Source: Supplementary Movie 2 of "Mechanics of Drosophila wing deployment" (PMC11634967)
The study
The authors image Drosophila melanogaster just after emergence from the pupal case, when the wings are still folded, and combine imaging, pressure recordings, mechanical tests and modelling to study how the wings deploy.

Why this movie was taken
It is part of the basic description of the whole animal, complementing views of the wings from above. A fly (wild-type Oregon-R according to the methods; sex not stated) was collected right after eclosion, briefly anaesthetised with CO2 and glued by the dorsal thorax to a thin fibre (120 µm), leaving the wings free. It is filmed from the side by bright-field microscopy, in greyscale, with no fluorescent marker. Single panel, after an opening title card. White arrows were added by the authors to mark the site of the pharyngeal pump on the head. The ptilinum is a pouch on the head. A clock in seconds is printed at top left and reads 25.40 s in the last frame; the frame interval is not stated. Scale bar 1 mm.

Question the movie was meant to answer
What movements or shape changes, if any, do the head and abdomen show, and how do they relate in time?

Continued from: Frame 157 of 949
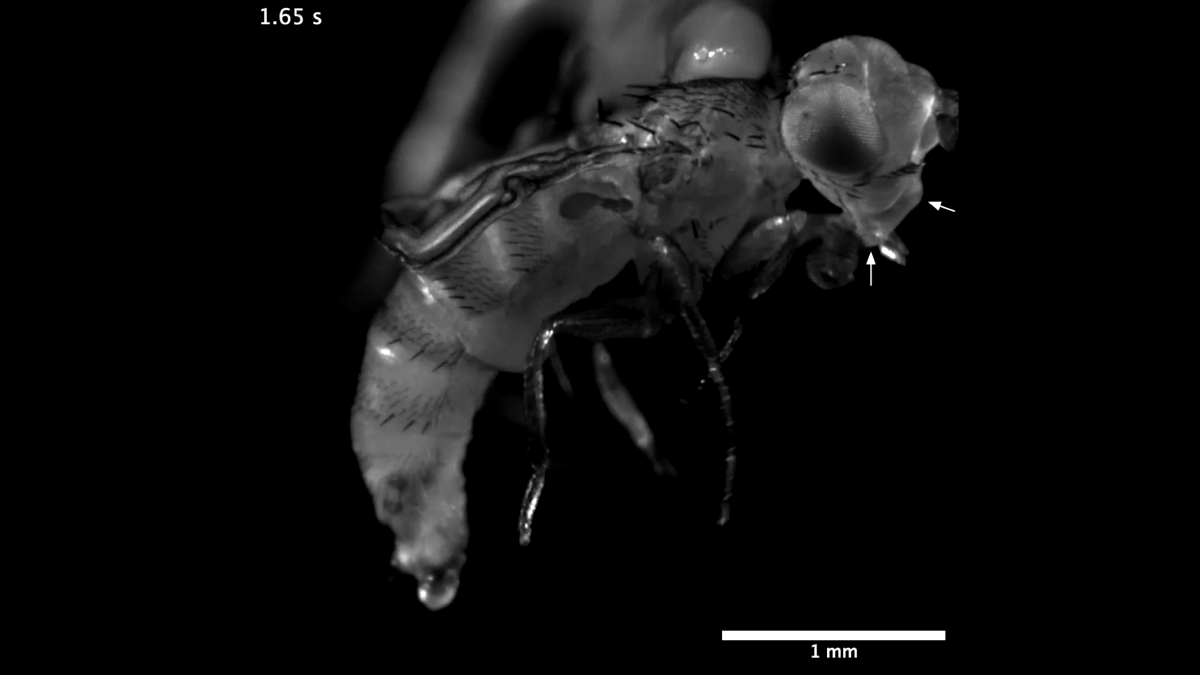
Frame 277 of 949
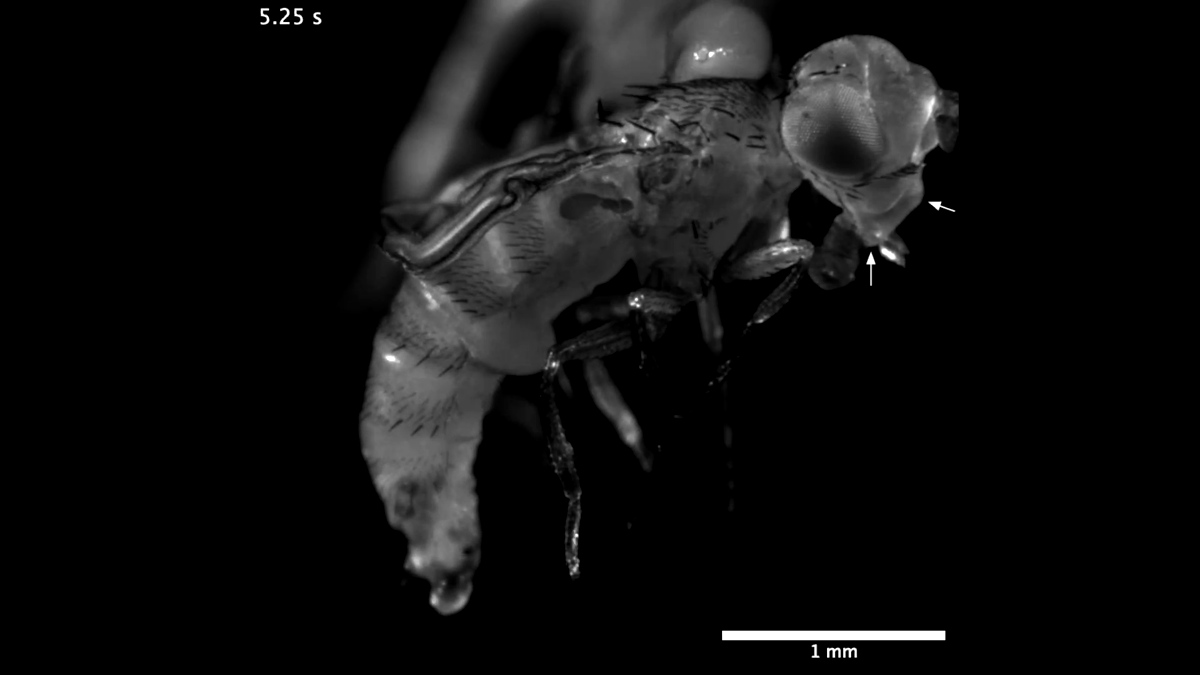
The abdominal muscles shorten the rear abdomen in one clear bout. By about 2.35 s it is some 0.16 mm, or 13%, shorter, and it is long again by 3.5 s. All the visible segments draw closer, and the abdomen widens slightly at its middle bristle row, as a fluid-filled tube would when longitudinal muscles pull. Near 2.65 s, during re-extension, the rear half jerks briefly forward. From about 3.45 s it drifts slowly forward, and from 4.05 s the small dark spot near the tip turns back into side view, so a gentler bend and twist is returning.

The pharynx keeps pumping throughout. The clypeus snaps inward five times, at 1.92, 2.64, 3.30, 4.02 and 4.68 s, so strokes come about every 0.7 s, much faster than the abdominal cycle. The stroke at 2.64 s, during the jerk, is the deepest of the five.

The soft front of the head sinks by about 0.01 mm as the abdomen re-extends, then bulges by about 0.02 mm as it curls and shortens slightly again. Hemolymph displaced from the abdomen could produce this. The front belly bulge also projects further by the end.

A foreleg sweeps past the mouthparts near 1.85 s, after which the legs soon quieten, so the slow drift is less easily explained by struggling.

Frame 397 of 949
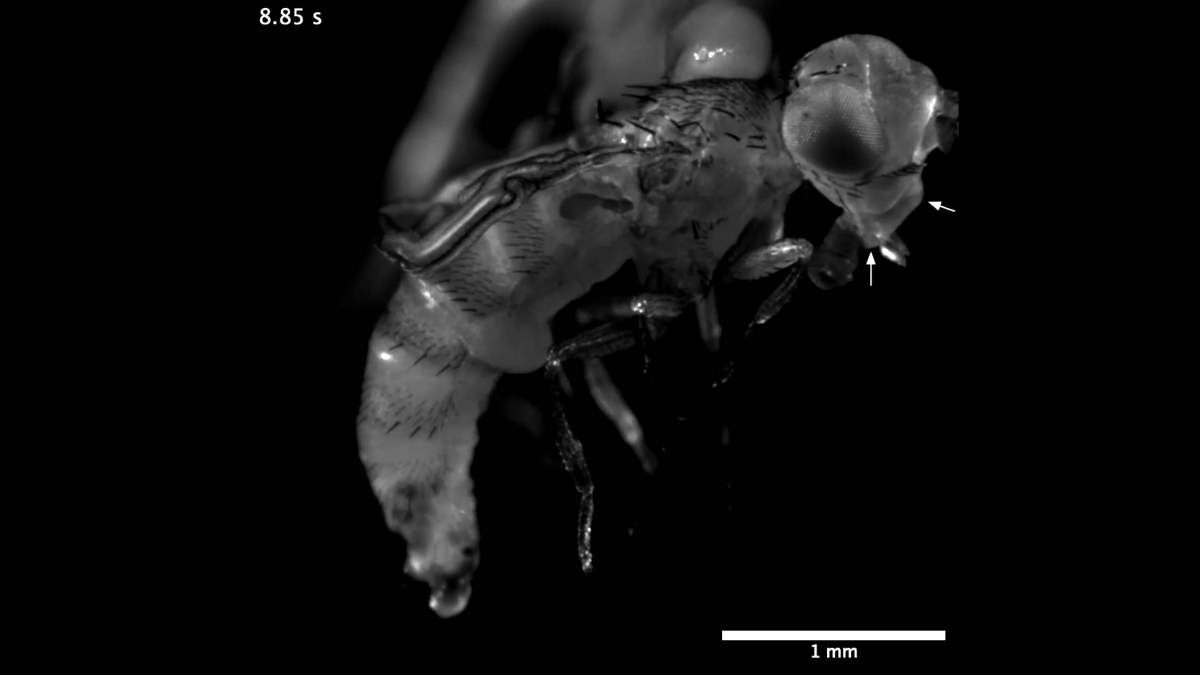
The pharynx pumps steadily while the abdomen stays nearly still, so the head rhythm needs no abdominal movement to drive it. The clypeus snaps inward six times between 5.25 and 8.85 s, about every 0.65 s, each stroke brief and followed by a slower return. With the head and legs quiet, neither nodding nor a passing leg explains it.

The abdominal muscles hold the gentle curl. Its length drifts by only about 0.05 mm, slightly longer around 7.2 s and slightly shorter again by 8.85 s, while the small dark spot stays in side view. Low, sustained muscle tone could hold this shape, but so could passive stiffness of the soft cuticle at a steady internal pressure.

The soft front of the head bulges a further 0.01 mm or so during this hold, although the abdomen makes no matching squeeze. Swallowed air accumulating over several strokes, or rising tone without a visible change of shape, could produce that. The front belly bulge recedes only marginally, and the wing remains folded, so any pressure present has not visibly begun to open it.

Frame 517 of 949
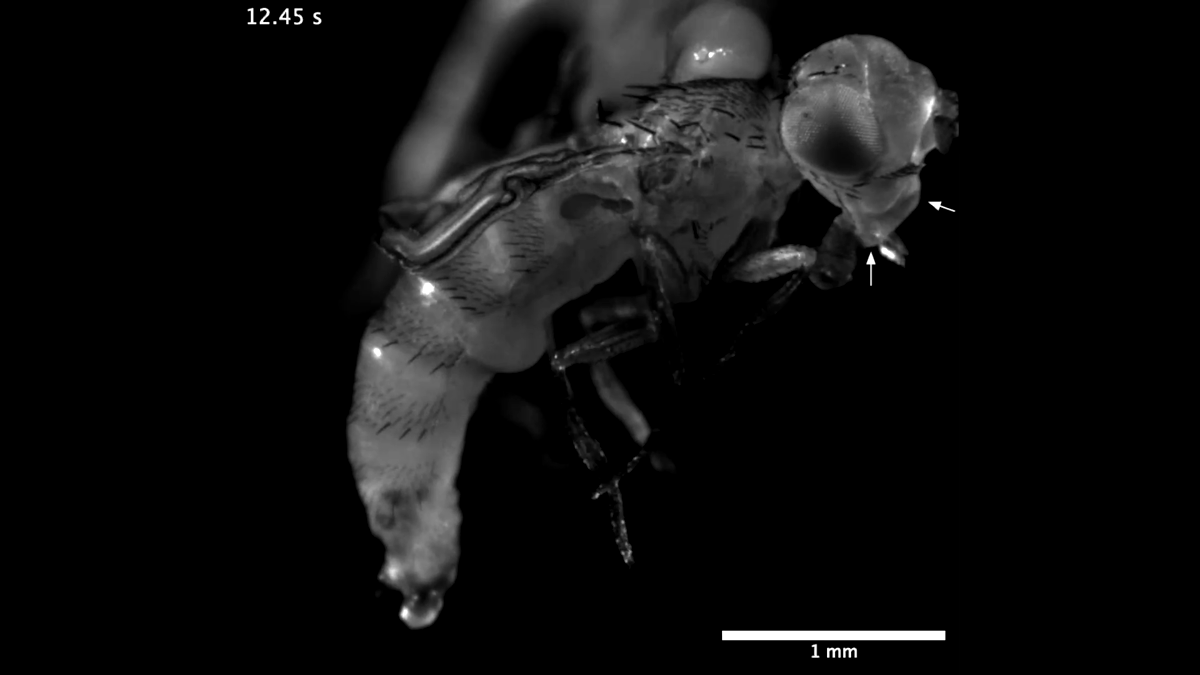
The abdominal muscles end the long hold and release the bend and twist, while pharyngeal pumping continues without a break. After a slight shortening of about 0.04 mm near 10.4 s, the rear half eases backward from about 11.7 s and swings well away from the legs by 12.45 s, as the small dark spot near the tip rolls out of side view. This repeats the form of the earlier reversal, so the muscles that curl the abdomen have probably relaxed as their opponents shorten, perhaps with some elastic recoil.

The clypeus strokes inward six times, at about the same 0.6 to 0.7 s spacing before and during the release, so the pump keeps its own tempo.

The soft front of the head reaches its fullest outline so far near 11.3 s and then begins to flatten as the abdomen lets go. The front belly bulge recedes slightly too. Both fit a fall in internal pressure as abdominal tone is released, although the swinging abdomen also carries the belly wall with it.

A middle leg swings across the thorax by 12.45 s, again coinciding with abdominal motion, so a general postural movement remains possible.

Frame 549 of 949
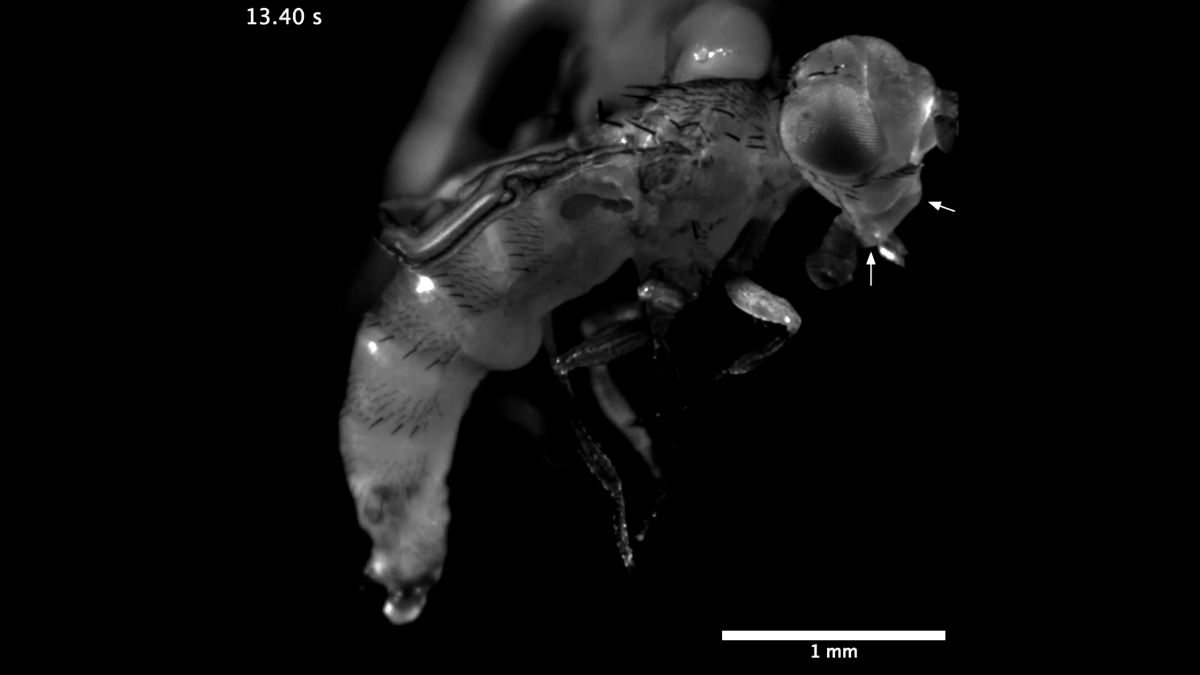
The abdominal muscles continue the slow unbending that began before 12.45 s: the rear half drifts about 0.1 mm farther from the legs with hardly any change in length or girth. This is a change of posture, with no visible squeeze and no added swelling from gut filling. The soft front of the head keeps flattening slightly and the belly bulge recedes a little, so internal pressure is probably easing rather than building.

The legs work on a faster timescale. A middle leg is raised across the thorax at 12.80 s and folded beneath it by 12.90 s, while a foreleg lowers and flexes. Both then nearly hold still, yet the abdomen keeps drifting until 13.40 s. This weakens the earlier idea that abdominal movement is simply part of struggling; slow muscle relaxation or elastic recoil could carry it on independently.

The clypeus makes one complete stroke, snapping inward by nearly 0.02 mm at 13.03 s and recovering by about 13.2 s, while the abdomen drifts on smoothly. Pump and abdomen are therefore active together without this stroke leaving a mark on the abdominal movement.

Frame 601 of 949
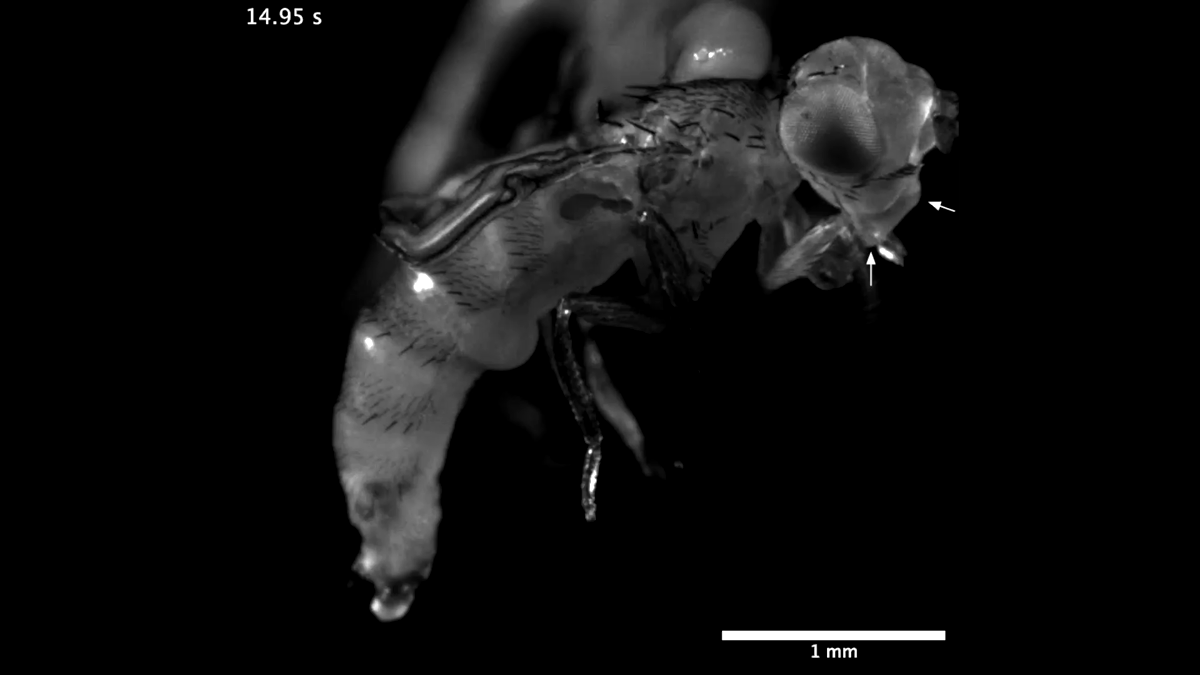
The abdominal muscles continue to let the rear half ease backward, more and more slowly, so the unbending that began before 12.45 s is nearing its end. Length and girth stay nearly constant, while the belly bulge recedes slightly and the soft front of the head sinks by about another 0.01 mm. Neither a squeeze nor swelling from swallowed air is visible, and a fall in abdominal tone would explain both changes.

Pharyngeal pumping continues with strokes at 13.93 and 14.59 s. The pause before the first, 0.9 s, is longer than earlier ones, and the second is deep, about 0.024 mm. Air swallowing therefore goes on while the head front flattens, so two strokes evidently do not offset the relaxation.

The legs again follow a faster programme. A middle leg swings up across the thorax by 13.85 s, drops back by 14.15 s and is raised again by 14.95 s, while a foreleg leaves its flexed position and reaches forward beneath the mouthparts from about 14.6 s. The abdomen shows no matching jerks, which strengthens the view that slow postural relaxation or elastic recoil carries it separately. The clypeus already moves inward before the foreleg crosses it, so the stroke is not a leg artefact.

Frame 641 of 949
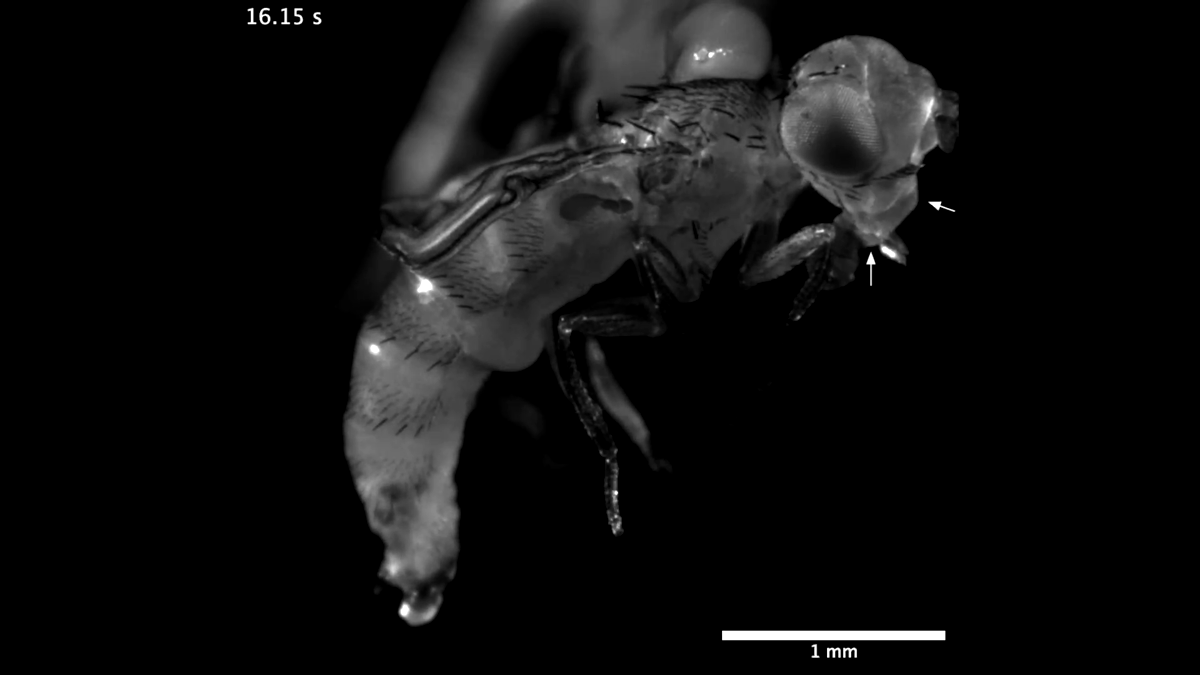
The abdominal muscles switch from release back to curling. The rear half stays almost still until about 15.55 s, then swings some 0.15 mm forward under the body by 16.15 s. Elastic recoil had been a plausible driver of the earlier unbending, but a pause followed by reversal suggests renewed shortening on the belly side, or easing of opposing muscles. The small dark spot near the tip stays out of side view, so bending predominates over twisting this time, and the abdomen keeps its length, so this is not a longitudinal squeeze.

The soft front of the head begins to bulge again as the curl builds, and the front belly bulge fills out. Both would fit abdominal tone and internal pressure returning together.

The pharynx pumps on either side of the switch: the clypeus snaps inward at 15.43 s, just before the curl starts, and at 16.09 s, leaving it creased and drawn in at the end. The foreleg reaches past the mouthparts at 15.30 s and has flexed back by 15.55 s, but it is clear of the clypeus as the first stroke occurs, so the pumping itself is readable here.

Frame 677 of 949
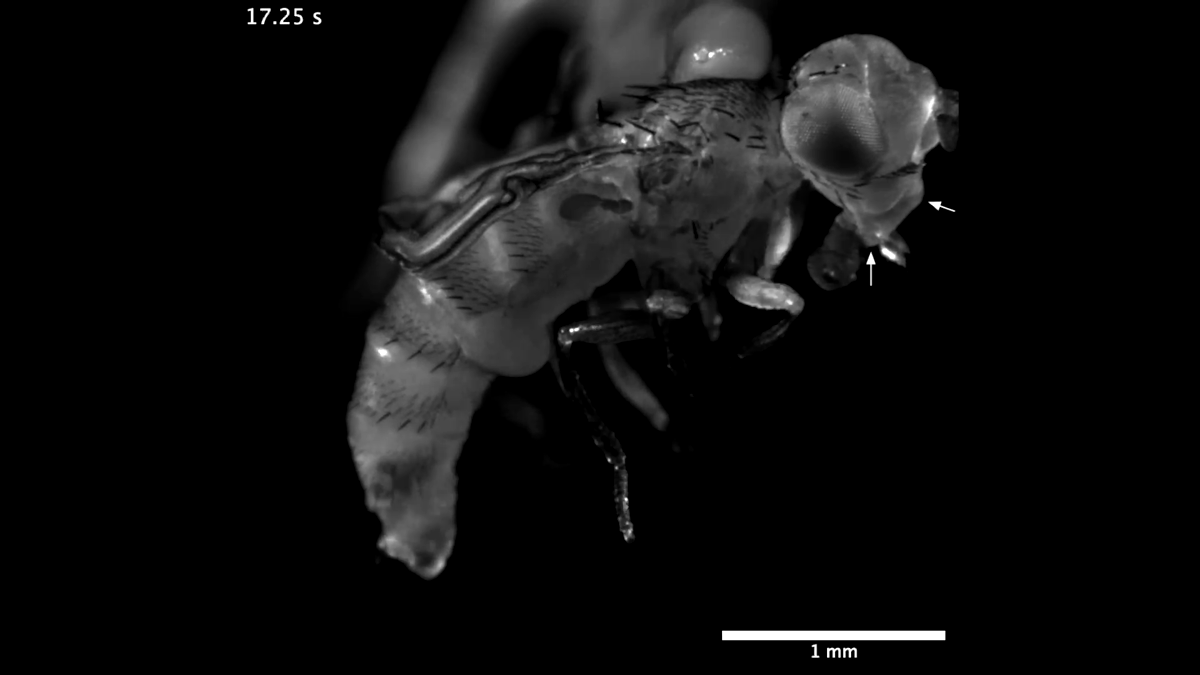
The abdominal muscles now shorten the rear of the abdomen strongly. The curl continues until about 16.6 s, and from about 16.35 s the tip also draws toward the body. By 17.25 s the abdomen behind the front bristle row is about 0.2 mm, or 17%, shorter and the narrow terminal knob has largely withdrawn. Segments farther forward close up along with the terminal ones, so longitudinal muscles are probably telescoping the whole rear half. A ring-like dark patch well ahead of the tip is carried forward, and the area beside it darkens, perhaps as internal contents crowd against the wall.

The rear does not narrow; at the middle bristle row it becomes slightly wider. The front belly bulge projects about 0.03 mm more and the soft front of the head bulges slightly further. Together these fit hemolymph or gut contents being pushed forward, although pressure is not measured.

A middle leg swings down and folds repeatedly while the abdomen shortens smoothly, so the two again run on different tempos. The clypeus makes one stroke, at 16.81 s, and is full again by 17.25 s. A single ordinary stroke during so large a contraction shows that the pump neither stops nor speeds up for it.

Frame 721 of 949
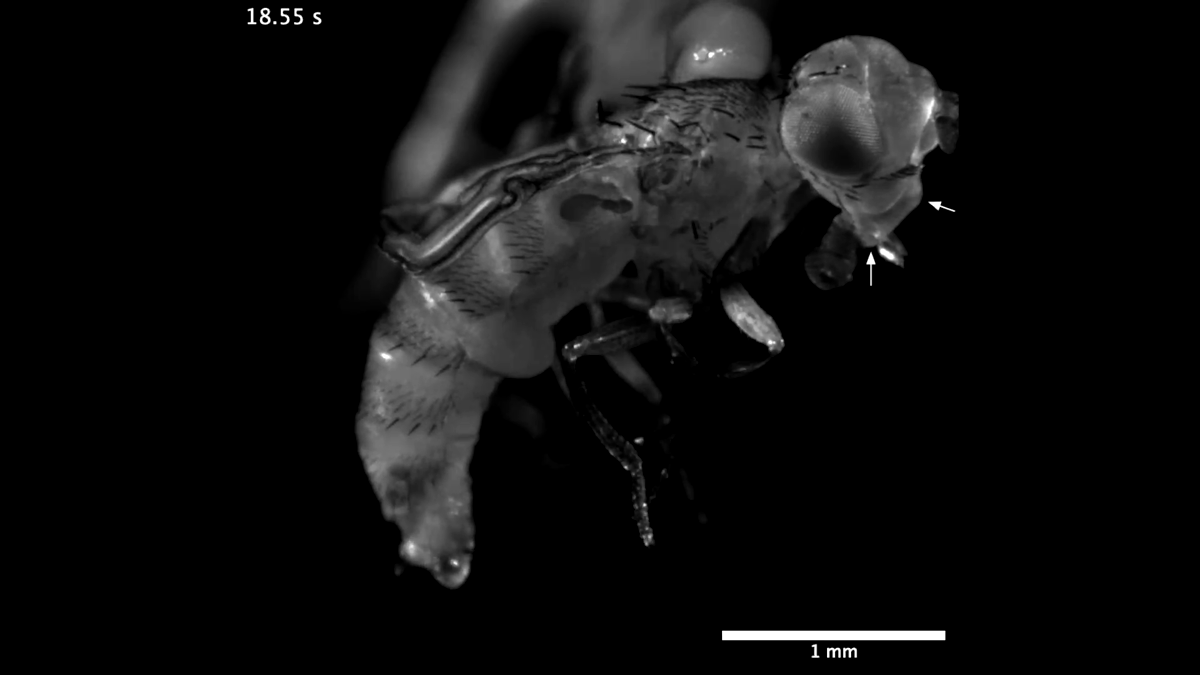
The abdominal muscles hold the shortening rather than releasing it. The rear shortens a little more until about 17.45 s, re-extends by roughly 0.09 mm by 18.05 s, then tightens again, so at 18.55 s it is still almost 0.2 mm shorter than before the contraction. The blunt end separates again into a small rounded terminal knob, so the very last segments partly slide back out while the segments ahead stay telescoped. Meanwhile the rear half keeps curling toward the legs. Longitudinal tone is probably being sustained as belly-side muscles add the bend.

The front belly bulge stays enlarged and the abdomen remains slightly wider at its middle bristle row, as expected if contents displaced from the shortened rear are being held forward. The soft front of the head flattens slightly during the partial re-extension and recovers as the abdomen tightens.

The pharynx strokes at 17.53 and 18.13 s, its usual interval, so a held abdominal contraction and rhythmic pumping now run side by side. A middle leg lies across the thorax at 18.30 s and has swung away by 18.55 s with no matching abdominal jerk, again showing separate tempos. The wing remains folded.

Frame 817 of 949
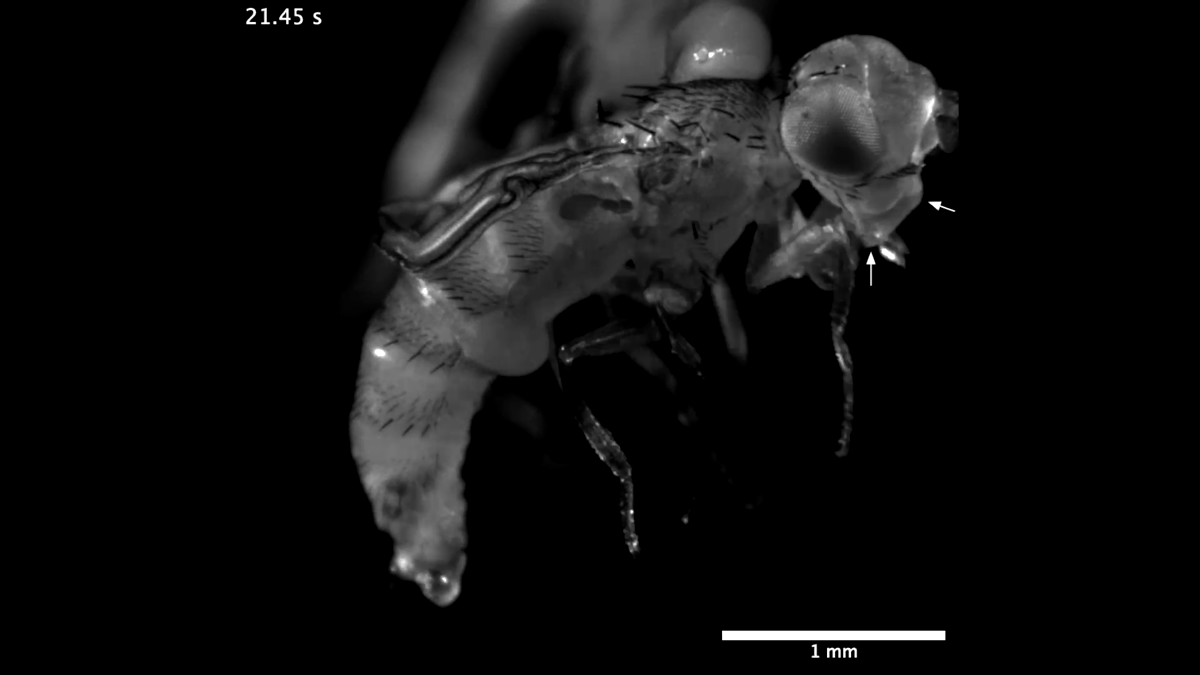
The abdominal muscles hold the rear short for another second, let it lengthen, then shorten it again. The curl stops by about 19.05 s and the abdomen stays telescoped until about 19.6 s. It then lengthens by roughly 0.18 mm by 20.45 s, stays long until 20.95 s, and loses almost half of that gain by 21.45 s. Most of the lengthening occurs in the segments ahead of the terminal ones, since the ring-like patch well ahead of the tip travels more than half as far as the tip. Longitudinal muscles probably relax, letting internal pressure push the segments apart, and then shorten again.

As the rear lengthens, its girth at the middle bristle row shrinks by about 5% and the front belly bulge recedes by about 0.02 mm. The soft front of the head falls slightly, then rises again with the new shortening. Fluid or gut contents thus probably move forward when the abdomen shortens and return when it extends.

The pharynx strokes five times, every 0.6 to 0.7 s, through hold, release and renewed shortening alike, so its tempo ignores the abdominal state. The foreleg reaches up to the mouthparts at 19.05 s while the tip is still, again separating leg activity from abdominal movement.

